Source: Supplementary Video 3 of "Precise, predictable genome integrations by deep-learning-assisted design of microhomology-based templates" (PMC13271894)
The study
The authors use CRISPR-Cas9 with donor DNA ending in short tandem repeats that match the sequence beside the cut, designed with the help of a repair-prediction model, and test insertion of transgenes in human cells, Xenopus tropicalis embryos and mouse brain.

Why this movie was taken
It is part of testing a reporter inserted at h11, an intergenic site on chromosome 1 chosen as a candidate landing site. The animal is an F1 X. tropicalis tadpole, offspring of an injected founder, carrying CarAct:dsRed2, in which a Xenopus cardiac actin regulatory sequence drives the red fluorescent protein dsRed2. Red is the only channel, labelled "Cardiac-Actin:dsRed"; there is one panel, with no control animal. The printed clock (h:m) runs from 00:00 to 06:06 over 231 frames, about 1.6 min apart if evenly spaced. Scale bar 250 µm. The paper lists widefield and Airyscan microscopes for live Xenopus time-lapse; which was used here is not stated.

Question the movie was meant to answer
Where in the living tadpole is red fluorescence seen, and does its pattern or brightness change as the animal develops?

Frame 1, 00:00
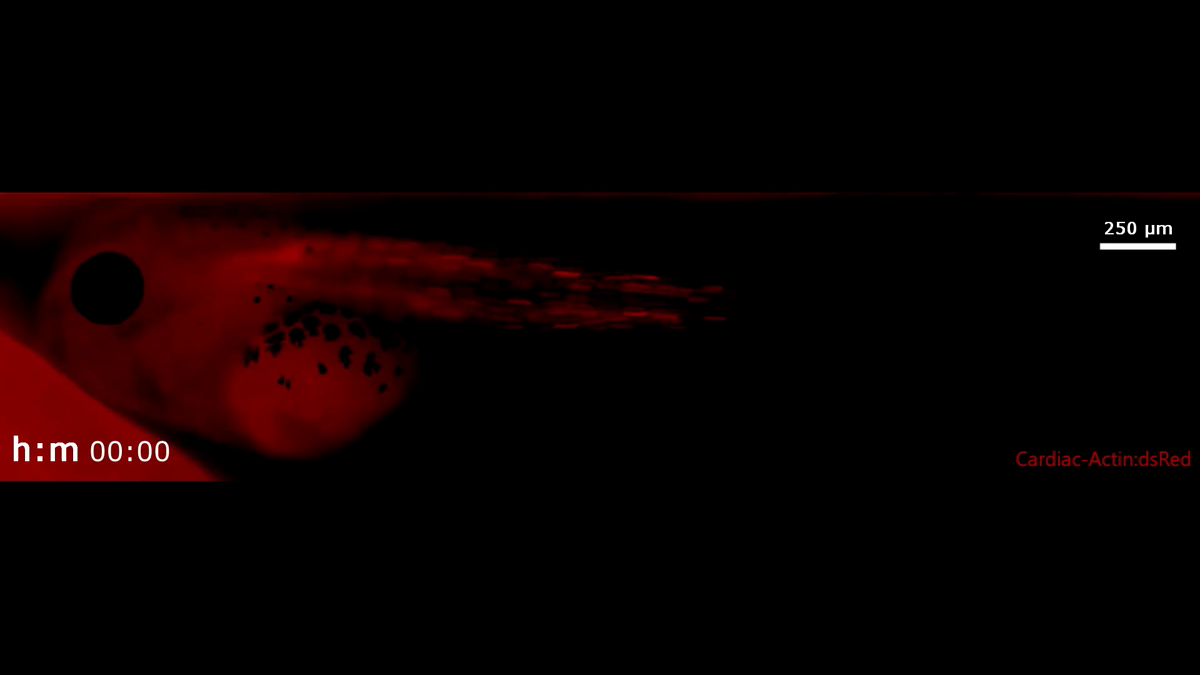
The tadpole's axial muscle is reporting its own differentiation. In Xenopus, somites form and mature from head to tail, and their myotomal cells elongate into fibres that each span about one segment. Cardiac actin, despite its name, is an early sarcomeric actin in these skeletal fibres as well as in heart, so its regulatory sequence should switch dsRed2 on in both. An F1 animal should carry the insertion in every cell, so the test is whether the h11 site lets this tissue restriction hold as the tail grows. DsRed2 matures over hours and is long-lived, so fluorescence lags promoter activity and integrates it.

Already, trunk and anterior tail muscle glows as a near-continuous band, while farther back the signal breaks into separate lengthwise fibres of unequal brightness. Only a few faint fibres lie beyond, and the close-up farther tailward is essentially dark. This fits a maturation gradient, though uneven expression or tissue depth could contribute. The diffuse glow of the yolky belly is probably largely autofluorescence; without a control, it and the head haze cannot be assigned to dsRed2. Pigment blocks light at the eye and belly melanophores. No distinct heart signal stands out.

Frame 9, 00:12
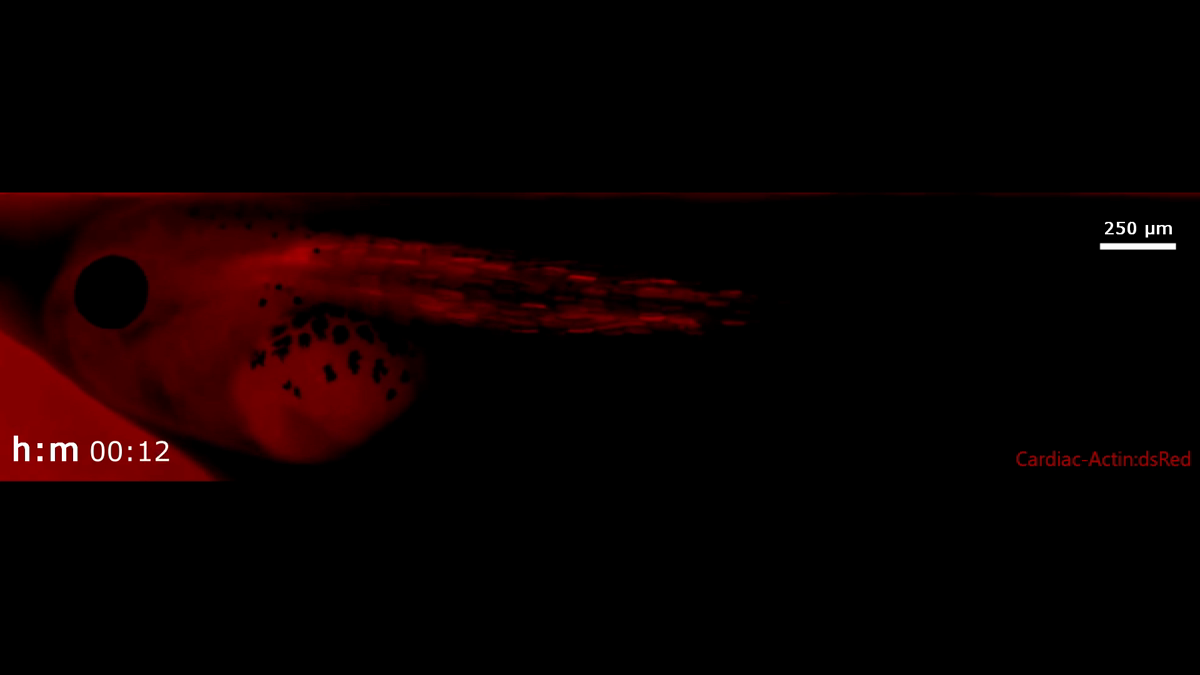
The tadpole's axial muscle is already lengthening and filling with reporter. The distance from the eye to a bright rear tail fibre rises from 2.02 to 2.07 mm, and two recognizable tail fibres move apart by about 2%, from 514 to 524 µm. The tail muscle therefore stretches along its length, as a growing axis would, although some straightening could add to the total.

The same fibres also brighten, their peaks rising about 12-40%. Twelve minutes is too short for a freshly made dsRed2 molecule to mature, but a pool made over earlier hours keeps turning red, so a steady rise is expected. Sharper focus on the trunk fibres and head melanophores probably contributes. A faint isolated fibre farther tailward becomes a little clearer.

Only two new pictures arrive, at 00:03 and 00:12, with exact repeats between them. The apparent steps are the sampling interval, so they cannot show twitches, slips or periods of rest.

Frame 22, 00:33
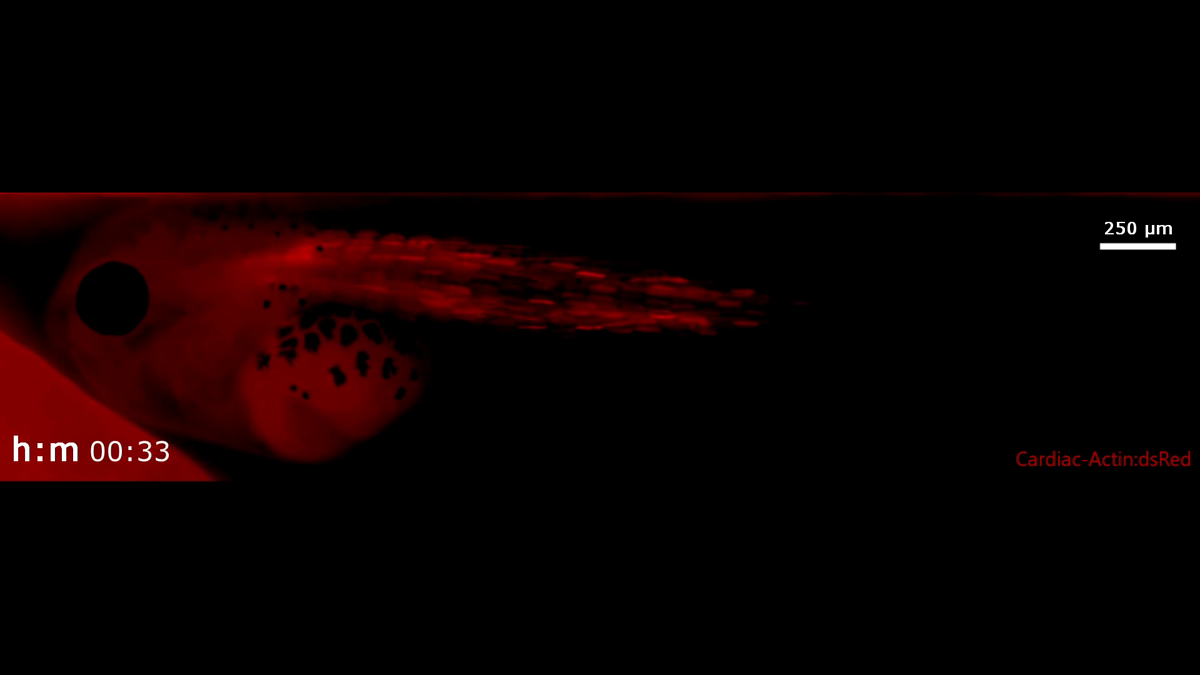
The myotomal fibres continue to gain reporter while the axis lengthens. Recognizable tail fibres brighten by about 10-25%, and the faint isolated fibre beyond the main group becomes nearly three times as bright. Ongoing production and maturation of dsRed2 in differentiating muscle is the likeliest cause; focus may help, but the gain reaches near and far fibres together. Bright and dim neighbours largely keep their order, so each seems to be adding to its own pool.

Two followed tail fibres separate further, from 524 to 538 µm, and the distance from eye to rear tail grows from 2.07 to 2.11 mm. Stretch within the tail itself favours growth over sliding of a rigid body. The eye also settles about 20 µm ventrally, so a slight roll is possible.

The dorsal edge of the trunk muscle now resolves into a row of rounded, segment-sized blocks, probably the upper ends of successive myotomes, which supports dsRed2 being in segmented axial muscle. New pictures come only at about 00:24 and 00:33, so the motion between them is unseen.

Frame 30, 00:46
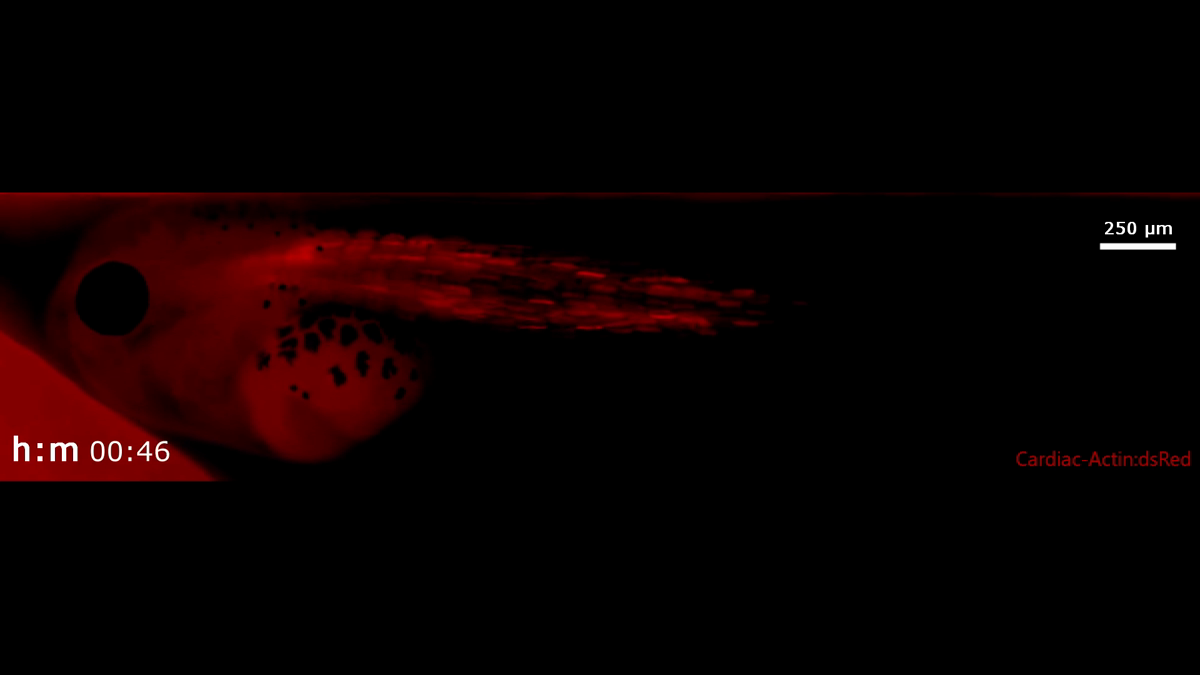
The myotomal fibres cannot be judged over this interval, because the movie repeats one picture from 00:33 to 00:46 while its clock runs on. The unchanged fibres say nothing about dsRed2 turnover, promoter activity or whether the animal was resting.

What the picture does show is where the reporter lies: segment-length fibres in trunk and tail, blocks along the dorsal trunk, and one faint fibre beyond the rear group. Between the eye and the belly, the throat and the region where the heart should lie show only diffuse haze, with no distinct dsRed2-bright chamber. In another Xenopus line, GFP under cardiac actin control marks the heart, the somites and a throat muscle, the interhyoid (PMC4990356), so a heart signal is a fair expectation. Weak expression, overlying tissue or blur could hide it, and a single picture cannot reveal a beat.

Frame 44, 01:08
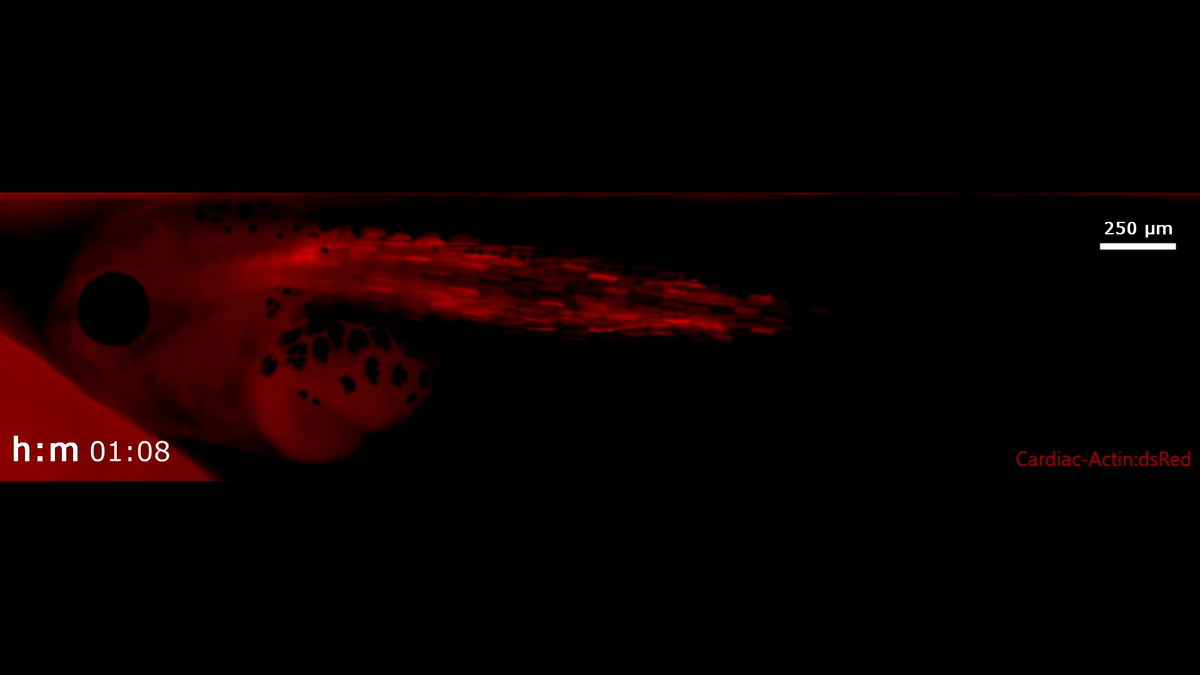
The axial muscle lengthens and its reporter builds up together. Displacement grows along the body: the front of the trunk moves about 20 µm tailward, a followed rear fibre about 60 µm and the isolated farthest fibre about 80 µm. Two tail fibres separate from 538 to 560 µm, or 4%, and the eye-to-rear distance rises to 2.16 mm, so extension occurs within the tail and is not just a slide of the whole animal. Straightening may contribute, but would not by itself separate neighbouring fibres along the tail so evenly.

The same fibres brighten by roughly 10-35%, and the gain is spread over all three new pictures, at about 00:48, 00:57 and 01:08. That gradual rise suits accumulating dsRed2 better than a single refocusing.

The gut changes shape as well: the groove between its front and rear lobes deepens, probably the yolky gut beginning to loop. The tissue around and behind the eye dims, perhaps through yolk use or spreading pigment, so the muscle gain is not a general brightening.

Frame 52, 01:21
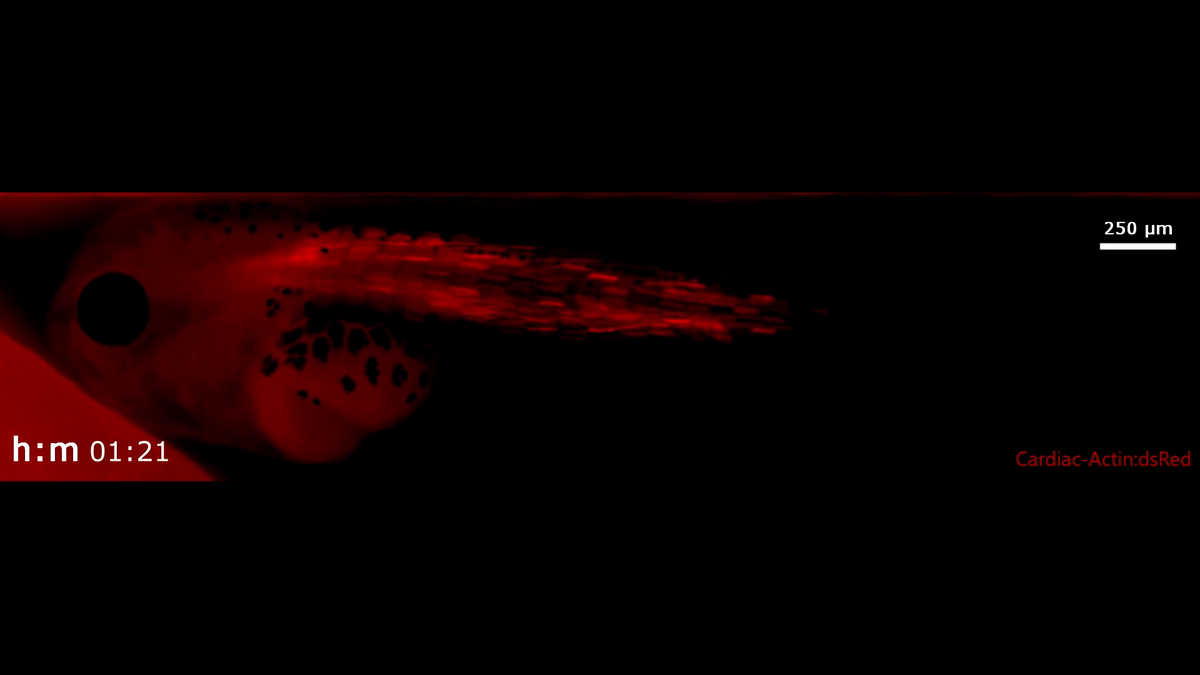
The tadpole's axial muscle gives no new information here: the movie repeats one picture from 01:08 to 01:21. The absence of elongation, brightening or recoil is therefore a property of the recording. It cannot be used against growth, against dsRed2 synthesis, or as evidence that the animal was holding a posture.

The picture does confirm the current pattern, with segment-length fibres in trunk and tail, segmental blocks along the dorsal trunk, one faint fibre beyond the rear group and a clearly two-lobed gut. The tissue between eye and belly still contains no distinct chamber, leaving cardiac expression unresolved.

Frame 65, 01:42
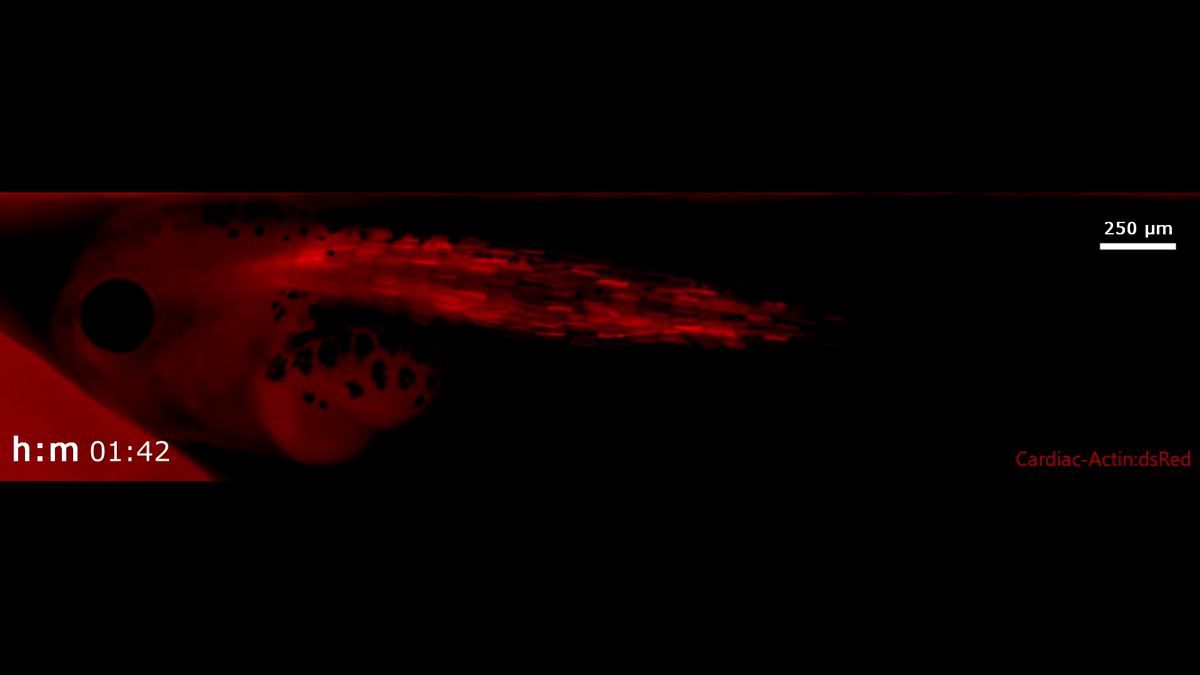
The tail's differentiating edge appears to move tailward, as another faint fibre comes into view. It lies beyond the main group on the ventral side, just visible at 01:23 and stronger at 01:32, while the isolated fibre first seen earlier also brightens slightly. New dsRed2 reaching visible levels in younger muscle fits this; a small tilt bringing a deeper fibre into focus is possible for any single fibre.

The axis keeps extending. The distance from eye to rear tail grows from 2.16 to 2.19 mm and two followed tail fibres separate from 560 to 571 µm, so the tail itself stretches. The eye sinks about 20 µm ventrally and the rear fibres dip as well, so the body also turns or bends a little.

Most tail fibres gain reporter, by about 5-12%, although the uppermost rear fibre looks broader and less bright at its peak, which probably is focus. Melanophores above the gut are merging into a continuous dark patch. No distinct heart signal has appeared.

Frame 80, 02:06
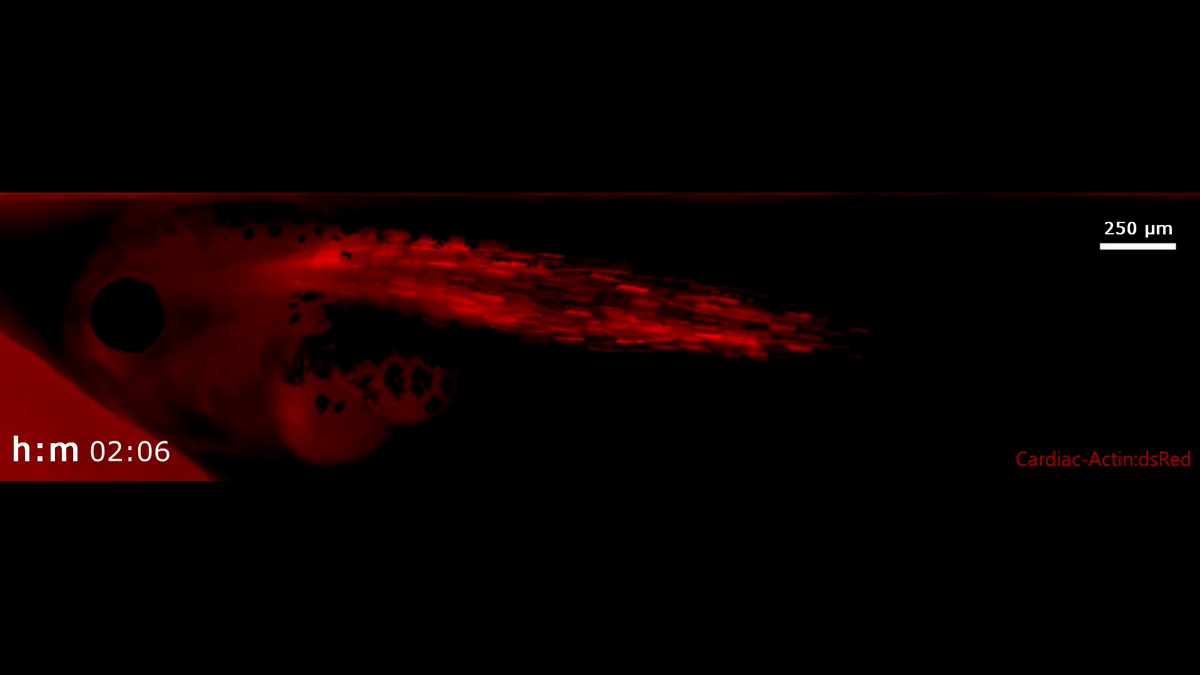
The head shows its first sign of localized reporter: a faint crescent appears below and in front of the eye at 01:53. It brightens while the haze behind the eye dims, so it is not a general gain in brightness. A jaw or eye muscle beginning to accumulate dsRed2 is a likely reading, although autofluorescence cannot yet be excluded.

The axial muscle continues to lengthen and fill. Two followed tail fibres separate from 571 to 589 µm and the eye-to-rear distance grows from 2.19 to 2.24 mm. Tail fibres brighten by about 9-27%, and the two faint fibres beyond the main group gain more, the dorsal one by nearly half and the ventral one about doubling. Better focus may help, but the rise continues an established trend.

The gut changes most abruptly between the new pictures at 01:44 and 01:53: its rear lobe foreshortens and its melanophores crowd. A roll of the trunk probably explains the sudden part, superimposed on gut looping. No distinct heart signal is exposed.

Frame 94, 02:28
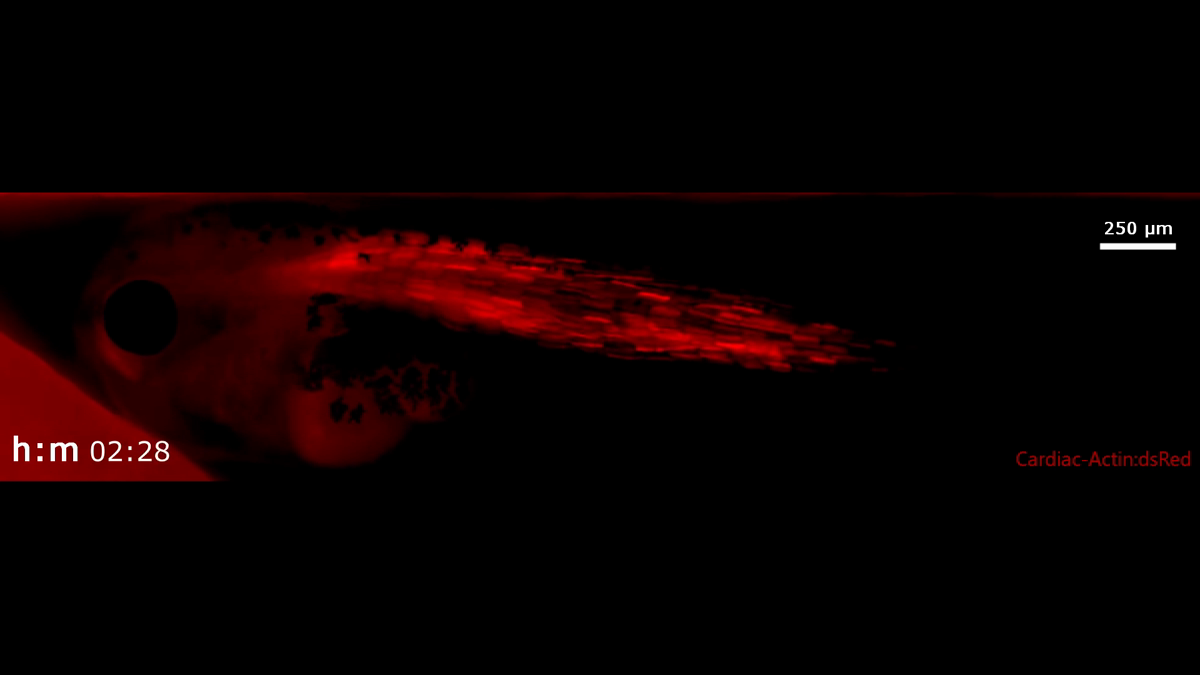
Reporter continues to accumulate in axial muscle and in the presumed head muscle. The crescent beneath the eye brightens in each new picture, at 02:08, 02:17 and 02:28, while the haze behind the eye falls, as expected if a muscle there is differentiating under a clearing surface.

In the tail, the farthest established fibres brighten, and a further very faint one becomes detectable behind them by 02:28. Two followed tail fibres separate from 589 to 597 µm and the eye-to-rear distance grows from 2.24 to 2.28 mm. The eye moves about 45 µm tailward, the front of the trunk about 55 µm and the rear fibre about 80 µm, so part of this is a shift of the whole animal and part is extension.

A bright patch at the front of the gut peaks at 02:08 and is gone by 02:17. Such a rapid loss cannot be turnover of a long-lived protein; rolling or gut movement probably carried it out of view. Gut melanophores crowd further. No heart chamber emerges.

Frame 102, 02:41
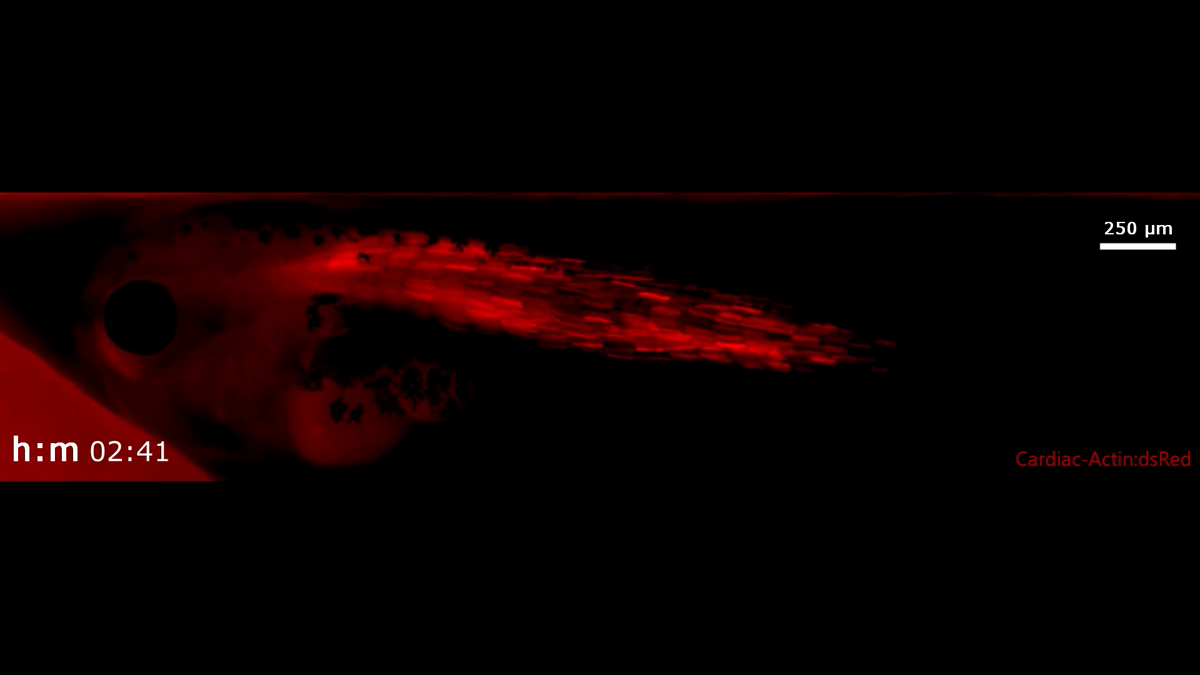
The tadpole cannot be compared across this interval, because one picture is repeated from 02:28 to 02:41. The fixed eye, gut and tail fibres do not show that a posture was held, that growth paused or that expression stopped.

The picture is still useful for the head. A soft crescent lies below and in front of the eye, brighter than the tissue around it. It could be dsRed2 in a jaw or eye muscle: in another Xenopus line, a cardiac actin reporter marks a throat muscle, the interhyoid, as well as heart and somites (PMC4990356). The crescent shows no resolved fibres yet, so autofluorescence or scattered light remains possible without a control. Farther back in the throat no heart chamber is visible, leaving cardiac expression unresolved.

